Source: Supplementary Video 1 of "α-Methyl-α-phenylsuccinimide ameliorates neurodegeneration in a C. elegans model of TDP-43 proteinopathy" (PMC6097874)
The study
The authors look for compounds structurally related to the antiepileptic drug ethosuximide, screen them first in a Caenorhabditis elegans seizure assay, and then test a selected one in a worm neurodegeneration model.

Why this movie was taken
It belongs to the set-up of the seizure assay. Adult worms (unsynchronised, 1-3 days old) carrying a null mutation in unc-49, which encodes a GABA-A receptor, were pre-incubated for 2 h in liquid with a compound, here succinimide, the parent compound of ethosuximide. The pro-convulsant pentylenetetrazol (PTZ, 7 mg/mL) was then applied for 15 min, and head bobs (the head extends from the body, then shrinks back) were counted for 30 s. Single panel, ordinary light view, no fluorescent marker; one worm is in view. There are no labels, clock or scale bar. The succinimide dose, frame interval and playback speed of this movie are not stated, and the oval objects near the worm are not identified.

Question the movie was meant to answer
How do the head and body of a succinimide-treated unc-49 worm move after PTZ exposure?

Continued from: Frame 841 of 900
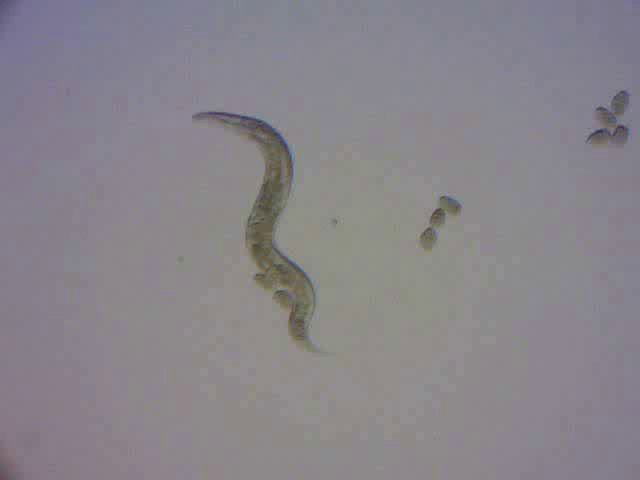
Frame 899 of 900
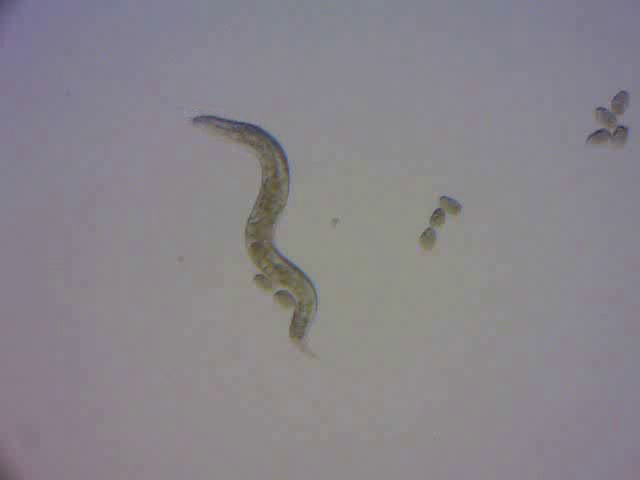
The worm ends the movie still making small, reversible head movements on a largely held body. The nose draws in slightly as it dips, then thrusts outward by more than a quarter of a body width within about ten frames, lifts, and finally draws back in the last frames, giving up about half of that reach. This is the largest extension and retraction so far, along the axis of the head, and fits a single small head bob. The thrust is mixed with nose flexion and a slight opening of the neck bend, so head muscles that steer the nose probably contribute.

Farther back, the rear bend eases off the two nearest eggs, which stay nearly still, and the tail tip swings gradually toward the egg-facing side. Dorsal tension near the tail is probably relaxing, if the vulva faces the eggs.

Across the movie, this mutant bends slowly and in alternation after PTZ, its front wave stops near mid-body, and its nose makes roughly 40 small, rhythmic extensions and retractions. That pattern fits weak head bobs with a poorly moving posterior better than a worm whose convulsions have been abolished. Earlier work found succinimide inert in this assay [PMC6200019]; this single worm cannot confirm that, and PTZ-only and dose-matched worms would be needed.

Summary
The worm's locomotor circuit bends the body by contracting dorsal and ventral muscle unequally. Normally, GABA acting through UNC-49 relaxes the muscle opposite each bend. In this mutant, slow bends still alternate along the body, probably through cholinergic drive and stretch feedback; other work shows that slow alternation does not need this inhibition [PMC7986531].

From frames 1 to 119 the worm holds an S-shape while the head turns slowly inward and the rear bend eases. By frame 193 the rear bend tightens again, and by frame 323 a hook has formed in the tail. From about frame 120 the nose makes small extensions and retractions along its axis, most often every 16 frames or so, through most of the movie; larger sideways sweeps come and go over it. From frame 423 to 617 the head unbends, then reverses its curve, while the front arch's curvature spreads to mid-body and pushes the nearest eggs. From frame 617 to 841 the new bend deepens and its rear edge travels from about 15% to 46% of body length, a slow head-to-tail wave that stalls near mid-body. The rear bend gradually opens but stays in place along the body. By frame 899 the tail hook has eased and the nose is still moving.

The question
The movie answers the descriptive question for this worm: the body moves slowly, mostly in its front half, and stays largely in place, while the nose makes roughly 40 small axial strokes, typically a tenth of a body width and at most about a quarter. Frames 1, 235, 531, 729 and 899 show the change in posture, and frames 841 to 899 the largest stroke. An axial extension and retraction is how a head bob is defined, and head bobs with a paralysed posterior are the known PTZ response of unc-49 worms [PMC6200019]. The strokes therefore probably are weak head bobs, although nose flexion contributes and many are near the limit of what the video resolves. In the paper's ethosuximide movie, the worm throws large bends and the same 16-frame rhythm is not found.

The movie does not show that succinimide suppresses convulsions. Earlier work found it inert in this assay at 4 mg/mL [PMC6200019]. This movie has no PTZ-only worm, stated dose or replicate, so whether the bobs are weakened here remains open.

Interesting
The neck reverses its bend (frames 467-841), but the wave stops near mid-body and gives little propulsion. The posterior may be paralysed by PTZ, the wave may be too weak, or the surface may give little grip. I am confident of the stall, but not its cause. Curvature maps in mutant and wild-type worms, with and without each compound and PTZ, would help, as would muscle calcium imaging.

The nose keeps a fast small rhythm while the neck turns slowly (frames 193-323 and 617-683). Separate drives to head and neck muscle would explain it, one possibly convulsive. Confidence is moderate; higher-magnification tracking and calcium imaging of head motor neurons could test it.

The head region in front of the intestine appears about a fifth shorter by frame 893 than at frame 711. It may be a slow contraction of both sides of the head, or the head tilting out of the focal plane. Confidence is low; a side view or focus series would separate them.

No new egg appears, although the presumed vulval bump comes and goes, and rounded outlines inside mid-body from about frame 617 may be retained eggs. Egg-laying could be inhibited, or the movie could simply fall between bouts. Confidence is low; longer egg counts across drug treatments, with vulval muscle imaging, would distinguish these.

